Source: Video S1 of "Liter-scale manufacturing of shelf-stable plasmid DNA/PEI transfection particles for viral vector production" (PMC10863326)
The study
The authors assemble plasmid DNA and the cationic polymer PEIpro into particles of controlled size, scale up the process, and test the particles in cells and in lentiviral vector production.

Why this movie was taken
It is part of characterizing how particles of different sizes are handled by cells, here live rather than fixed. B16F10 cells expressing galectin-8-mRuby3 (red) were given 400-nm particles with 10% of the plasmid Cy5-labeled (blue/cyan), at 1 µg DNA/mL in reduced-serum medium. Galectin-8 is distributed in the cytosol and binds ruptured endosomes, so local red concentration reports endosome rupture. Single panel: all confocal z planes (0.27 µm spacing, 63x lens) stacked into a top-down view of a 3-D perspective; imaged area about 101 x 101 µm. Imaging began about 30 min after mounting, for a total of 4 h; frame interval not stated, no printed clock.

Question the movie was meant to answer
How do the Cy5 particle signal and the galectin-8 signal change in the cells over time, and how do they relate in position and timing?

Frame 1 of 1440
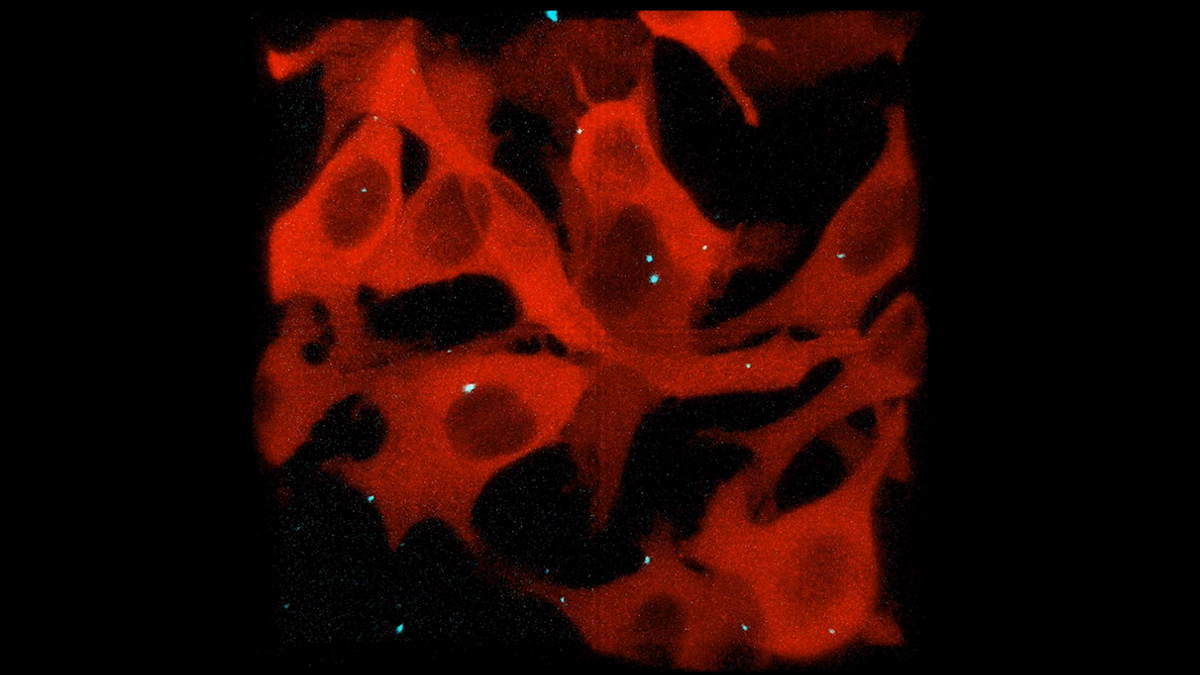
These B16F10 melanoma cells are poised to report endosome damage, but almost all of their galectin-8 is still idle. The galectin-8-mRuby3 lies smoothly through the cytosol and is dimmer over the oval nuclei, with no clear bright puncta or rings. Its level differs between neighbours, probably through unequal expression or cell thickness. The cells are well spread, with tapering processes, and look healthy.

Galectin-8 binds glycans that normally face the endosome lumen, so it gathers only where a torn membrane exposes them to the cytosol. In other work, positively charged DNA/PEI particles stick to anionic surface proteoglycans, are endocytosed, and help rupture the acidifying endosome, perhaps through PEI's buffering or direct membrane damage. Rupture gives the plasmid a route to the cytosol, a step toward nuclear expression.

Delivery is at an early stage: only sparse Cy5-DNA spots are present, some on cells or at their margins and others on cell-free ground. Several overlie nuclei, but the stacked top-down view cannot separate particles on the cell surface from those inside. A few look paler over cytosol, which overlap with diffuse galectin-8 could explain. The test is whether Cy5 accumulates in cells, and whether galectin-8 then condenses at those sites, and after what delay.

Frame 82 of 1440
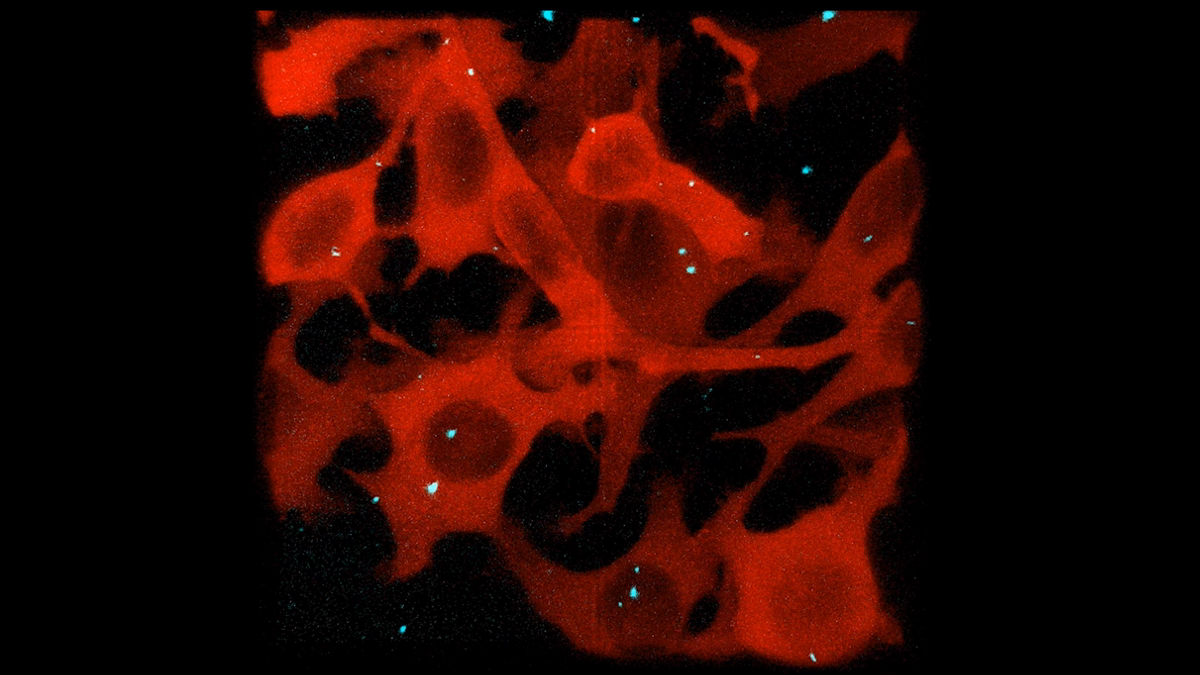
The cells are now collecting particles, but their endosomes still show no sign of rupture. Cy5-DNA arrives in discrete steps: the large cell left of centre gains a second bright spot partway through the interval, and the cell at the bottom gains a small cluster over its nucleus. Both additions persist. A scatter of spots over a cell-free gap appeared and was gone soon after, as expected for particles still drifting in the medium, so delivery probably depends on particles settling and sticking.

Several spots stay with their cells as these move. The pair over the large central nucleus shifts along with it, and spots over the far-left cell draw together near its nuclear edge. That fits firm surface binding or early endocytosis, which this view cannot separate.

Galectin-8 remains diffuse, even at spots present from the start, so contact alone does not recruit it. Meanwhile, the cells keep crawling, drawing out thin processes and reshaping the gaps between them, which suggests no obvious early toxicity.

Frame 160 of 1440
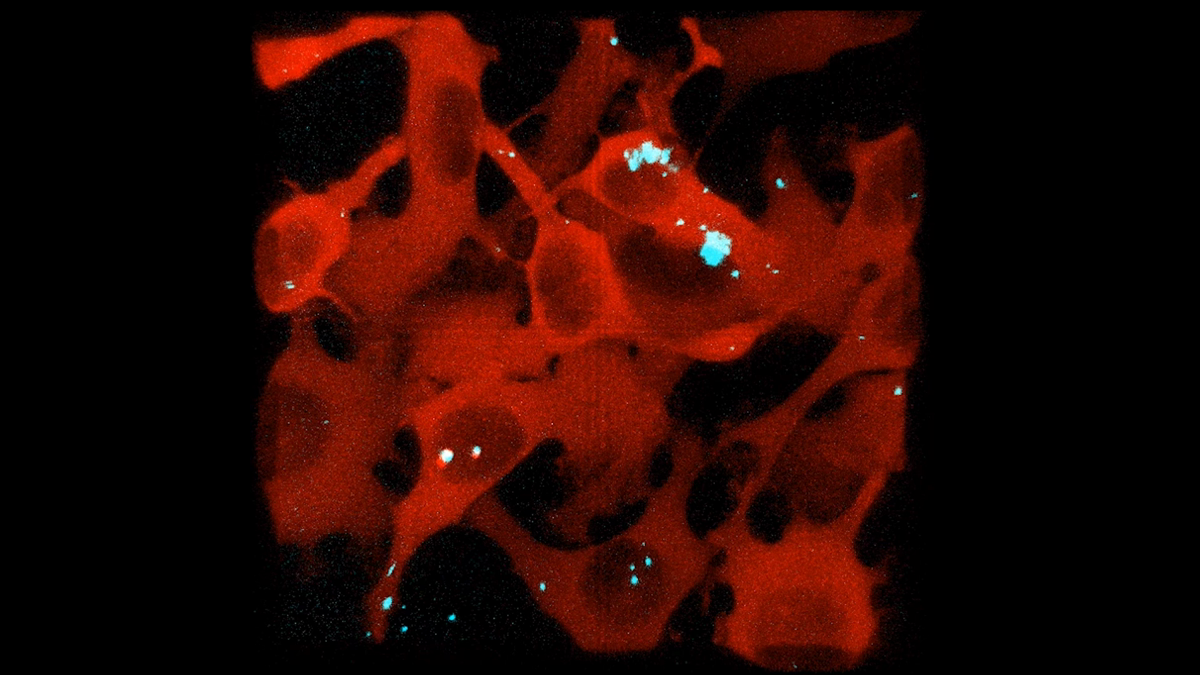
The first endosomes have torn open. In the large cell left of centre, galectin-8 condenses at both Cy5-DNA spots: faintly beside the spot over the nucleus first, then as an intense halo around the other. In the current frame both are whitish with a galectin-rich rim. Galectin-8 appears well after Cy5 arrival and at separate moments, so each endosome probably fails on its own schedule. This also settles location: these two particles were internalized. Rupture does not show that DNA escaped, as the Cy5 stays compact.

Two clumps several micrometres across land abruptly on the upper cell and beside the large central nucleus, then stay with the cells. Such sudden arrival suggests preformed aggregates settling from the medium. They recruit no clear galectin-8 and may still be outside; their paleness probably reflects overlap with cytosol. The bottom cell's older spots also remain unmarked.

The cell with ruptured endosomes still extends a long process over particles on bare ground, so this damage is not immediately disabling.

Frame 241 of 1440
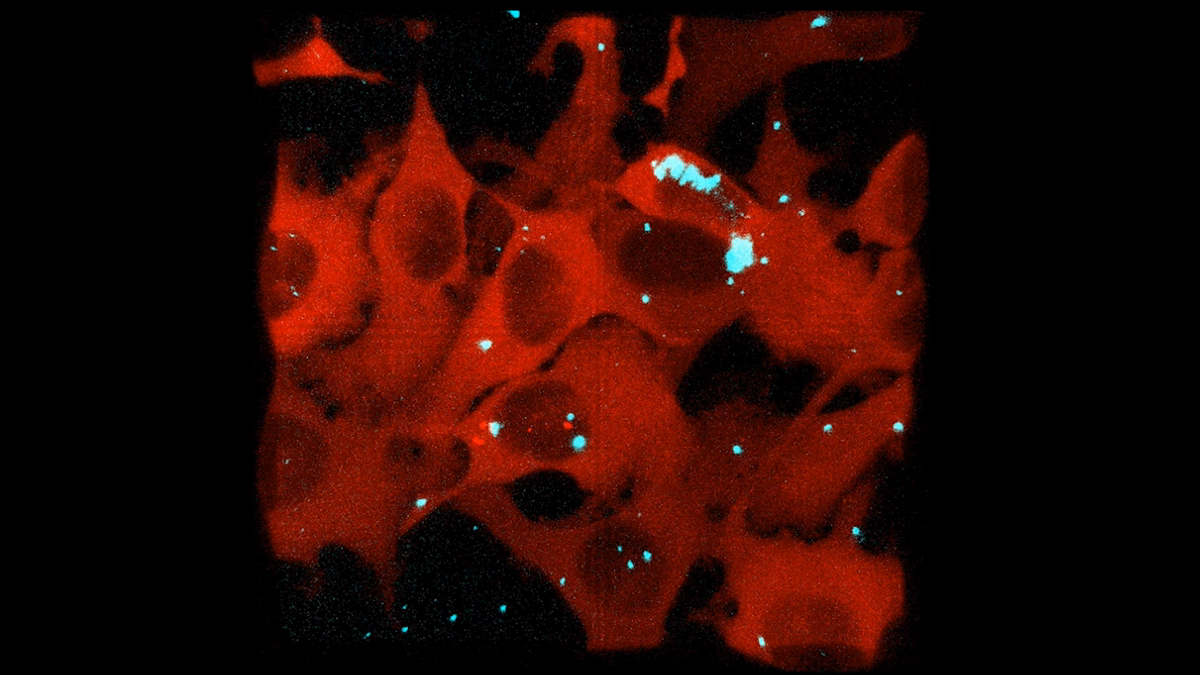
In the cell with torn endosomes, galectin-8 and Cy5-DNA are now coming apart. Both particles lose their galectin-rich coat early in the interval, while galectin-8 persists as separate patches beside them. On the cytoplasmic side of the nucleus it breaks into several puncta, some briefly elongated, and fewer remain now. Probably the torn membrane fragments or tubulates, and is then repaired or cleared by autophagy; the particles may have slipped out into the cytosol. The Cy5 stays compact, so this does not show free plasmid or nuclear entry.

The same cell receives a third particle at its edge, which ends up beside the nucleus without galectin-8. As the cell withdraws its long process, a particle near the tip moves toward the cell body, as expected for one bound to or held in it.

Other particles keep landing, yet neither they nor the large clumps recruit clear galectin-8. The upper clump stretches along its narrowing cell, so it is probably a deformable surface aggregate.

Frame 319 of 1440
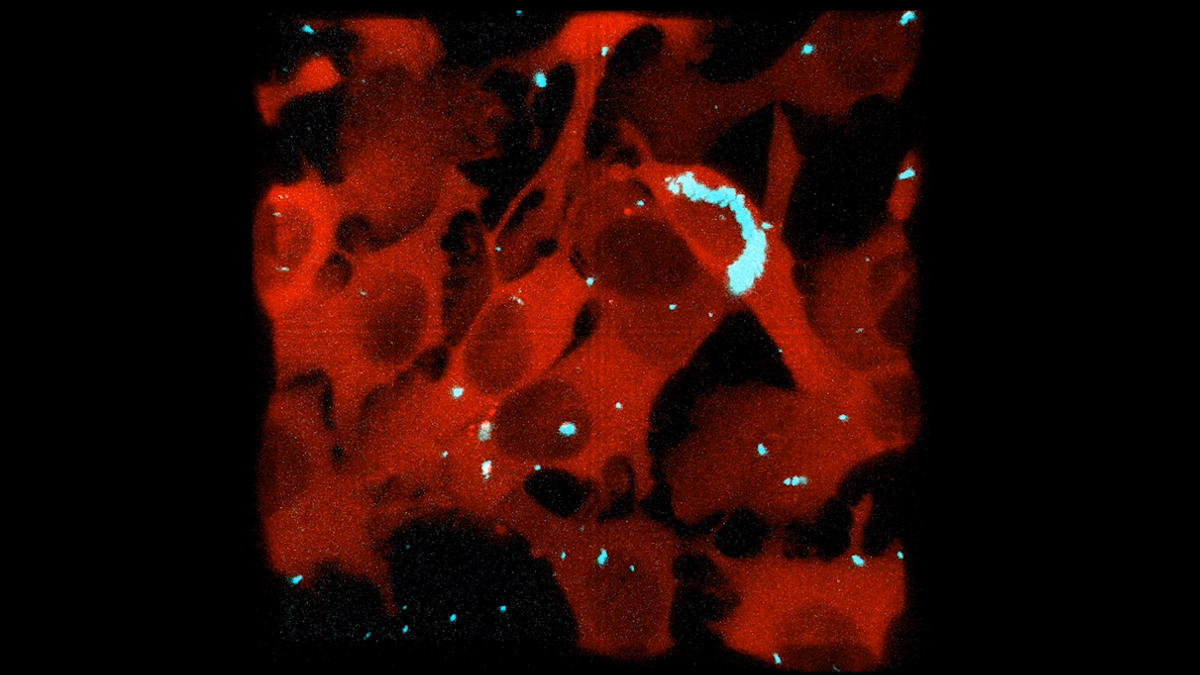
Endosome rupture is spreading within and between cells. In the cell with the earlier damage, the particle drawn back with the retracting process picks up galectin-8 early in the interval. A galectin-rich patch then separates from the Cy5-DNA as both travel toward the cell body, and they overlap again by the end. This particle was therefore internalized, and its endosome tore well after the first two. A fourth rupture appears beside the large central nucleus: a particle there turns whitish, then lies next to a distinct galectin-8 spot.

The older damage is diverging. Over the nucleus, the galectin-8 patch disappears while the neighbouring Cy5 spots coalesce, consistent with membrane clearance. The particle beside the nucleus starts to loosen: since frame 160 its peak Cy5 has fallen by about a quarter and its outline has widened by about a third, while its total signal holds. Partial decompaction or breakup would explain this better than overlapping galectin-8 alone.

The space between the two large clumps fills abruptly, making a crescent that covers about 1.7 times their combined area within one time step. More aggregate has therefore probably landed between them. The crescent follows the upper cell as it elongates, with its lower end near the large central nucleus. Still without clear galectin-8, it is probably surface-bound. Meanwhile, a cell at the upper left spreads a broad, ruffled lamella.

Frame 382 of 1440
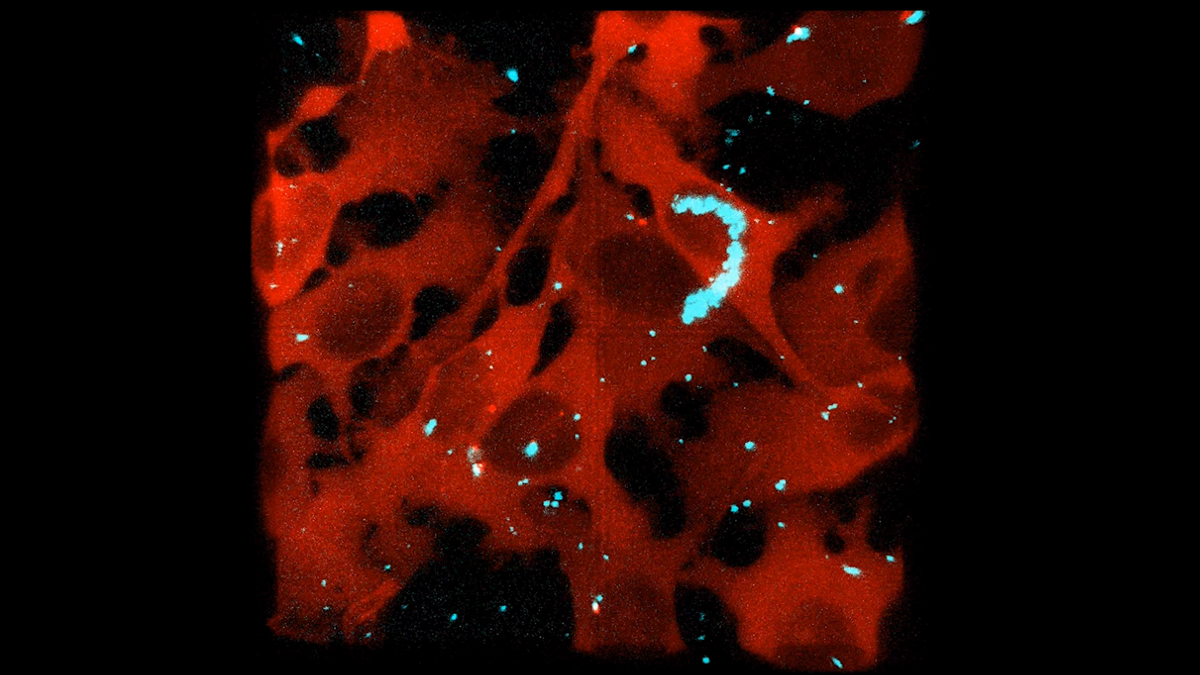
Rupture has now reached cells that had held intact particles, so damage is becoming more widespread without being synchronized. In the upper-right cell, a Cy5-DNA particle present since the last note turns whitish and then carries a galectin-rich patch at its side. Another particle at that cell's outer margin passes through a similar whitish, patchy phase and looks mostly Cy5-only again by the end. The bottom cell, whose spots had long stayed unmarked, now has one with adjoining galectin-8. Its long delay probably reflects slow uptake or endosome maturation.

Galectin-8 and Cy5 keep rearranging in the first damaged cell: the patch separates from the retrieved particle, then that particle moves up against the older one beside the nucleus. The older cargo is now pale and grainy while the newcomer is compact and whitish, so loosening continues at the site that ruptured first. Near the central nucleus, galectin-8 briefly broadens into a lobed patch before shrinking, perhaps as torn membrane is remodelled.

The crescent curls with its cell, still without clear galectin-8. Fresh particles cluster at the first damaged cell's lower edge, while cells at upper left shift their contacts and remain motile.

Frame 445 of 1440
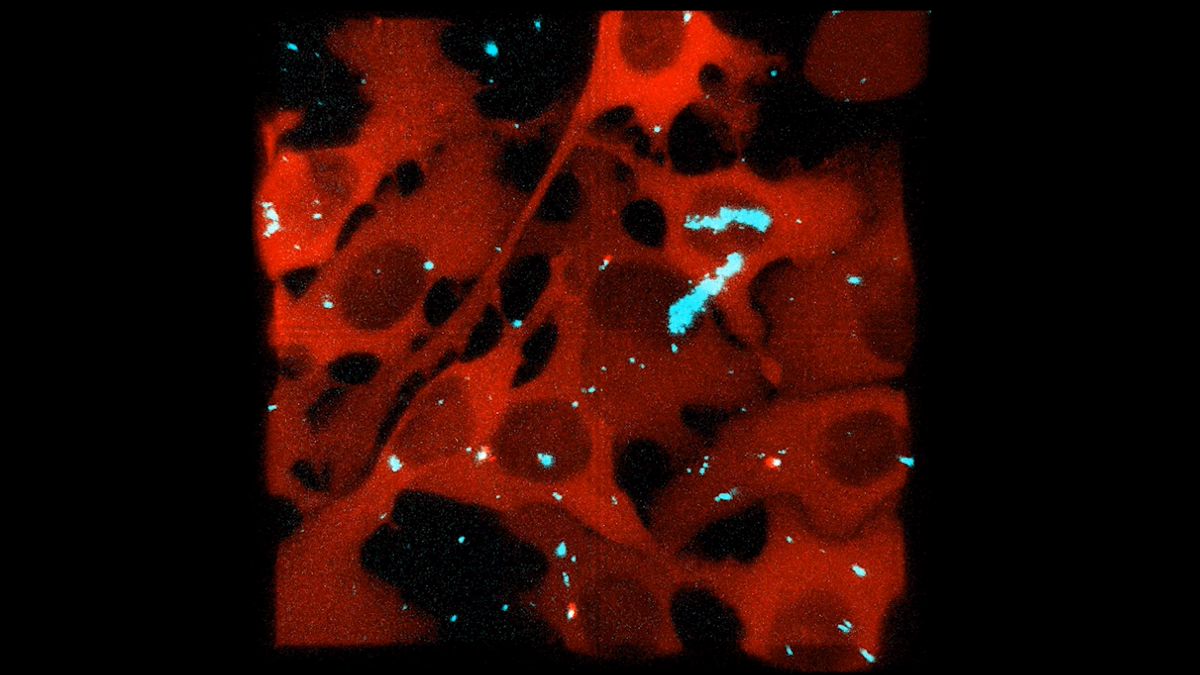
The large DNA/PEI aggregate is pulled apart as the cells beneath it move. The upper cell withdraws its long trailing process and widens, and the crescent bends sharply, thins at its elbow, then separates late in the interval. One half stays over that cell's nucleus, while the other extends toward the large central nucleus, so both cells probably grip it. Neither half recruits clear galectin-8, so adhesion without endosome rupture remains likely.

Rupture reaches another cell, at lower right: an intense, elongated galectin-8 patch appears abruptly beside Cy5-DNA, then compacts and partly overlaps it. Near the central nucleus, galectin-8 breaks into small puncta, and by the end one lies beside Cy5 again, consistent with moving damaged-membrane remnants. Galectin-8 also persists at the bottom cell's site and at the first damaged cell's perinuclear particles, so clearance is slow or rupture recurs. At the perinuclear site the older cargo remains a pale, grainy patch around the compact newer particle. This is local loosening, with no visible spread of Cy5 through the cell.

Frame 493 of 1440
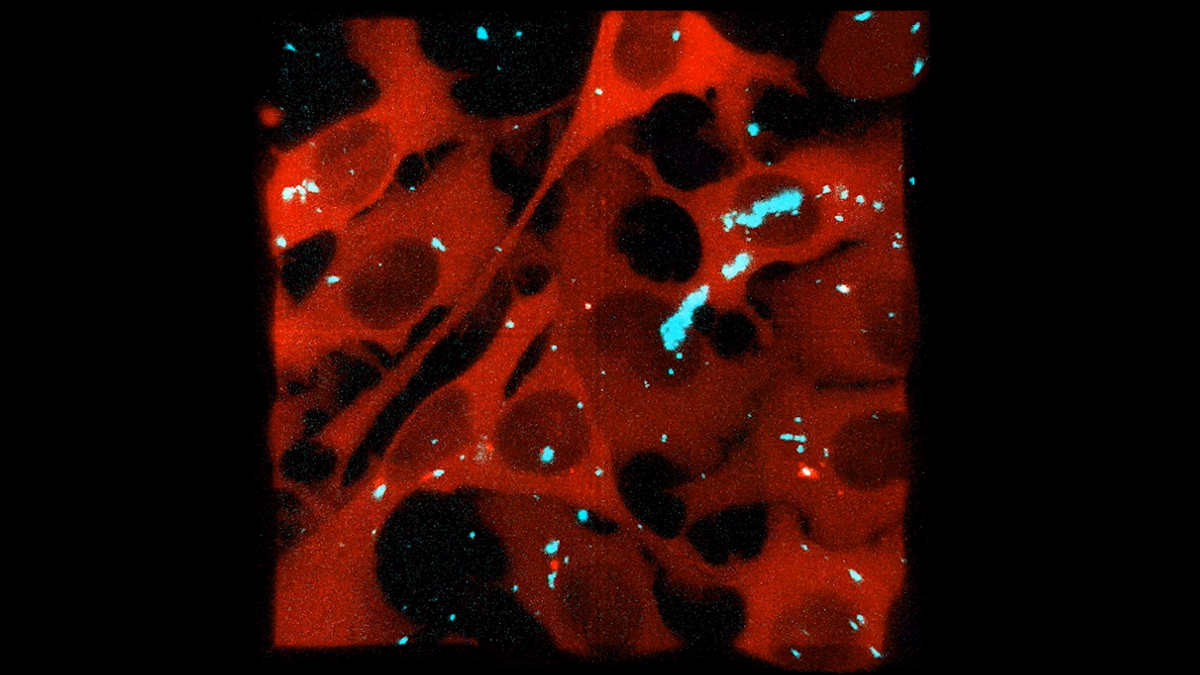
The cells keep pulling the large aggregate apart: the half spanning two cells thins at its middle and snaps, leaving one piece over the upper cell's cytoplasm and one beside the large central nucleus. This supports both cells gripping it. Late in the interval a row of pale Cy5 spots appears beside the upper cell's nucleus. They could be shed fragments, new arrivals or one moving particle recorded at several depths, and their pallor may be cytosolic overlap.

Rupture reaches another particle in the cell to the right. Long Cy5-only, it gains a galectin-8 patch at its side, then turns whitish, so its endosome tore well after arrival. At the first damaged cell's lower edge, galectin-8 now adjoins more Cy5, another probable rupture.

In that cell, the compact newer particle separates from the cargo that ruptured first, and the older cargo is exposed as a faint, grainy Cy5 haze with galectin-8 puncta at its rim. Its DNA has dispersed further but only locally, through decompaction or breakup, though drift in depth could contribute. Elsewhere galectin-8 fragments at the lower-right rupture and separates from Cy5 in the bottom cell, as expected for membrane remnants moving independently.

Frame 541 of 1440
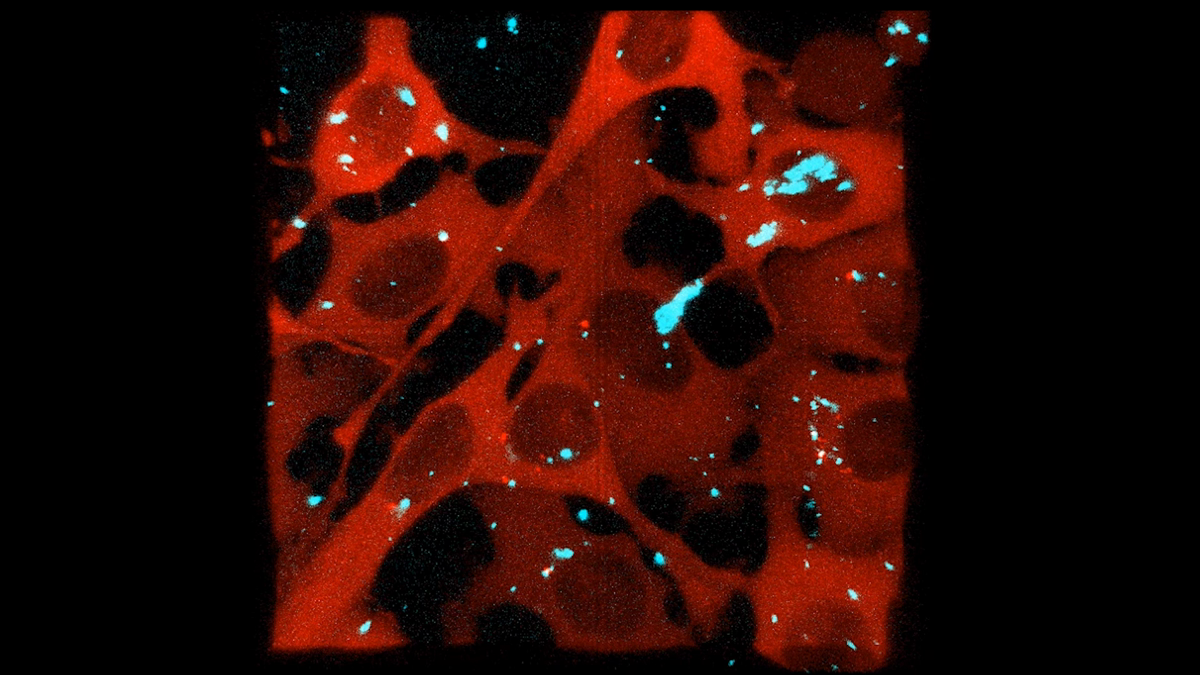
Endosome rupture now reaches the cell below the upper-left cell: its long-unmarked particle beside the nucleus gains a small galectin-8 patch early, then turns compact and whitish. Its Cy5-DNA stays punctate, so rupture again precedes any visible dispersal.

At lower right, where galectin-8 was already concentrated, the patch breaks into small puncta scattered among several Cy5 spots, as expected if torn membrane fragments while particles separate. At the last time point a longer string of Cy5 dots continues over the cell-free gap below. It probably includes a drifting particle recorded at successive depths, so it cannot all be cargo spilling from that site. In the cell to the right and the bottom cell, galectin-8 still sits beside Cy5. The grainy haze in the first damaged cell remains, but has not spread.

The upper-left cell pulls in its left side and becomes more compact around its nucleus. Particles shower onto its right margin at one time point and are replaced by a few larger clumps at the next. Particles gathering together, or a few aggregates recorded repeatedly while settling, would both look like this. The clumps lack clear galectin-8, so are probably still surface-bound. The large aggregate's upper piece folds over its cell's nucleus, also unmarked.

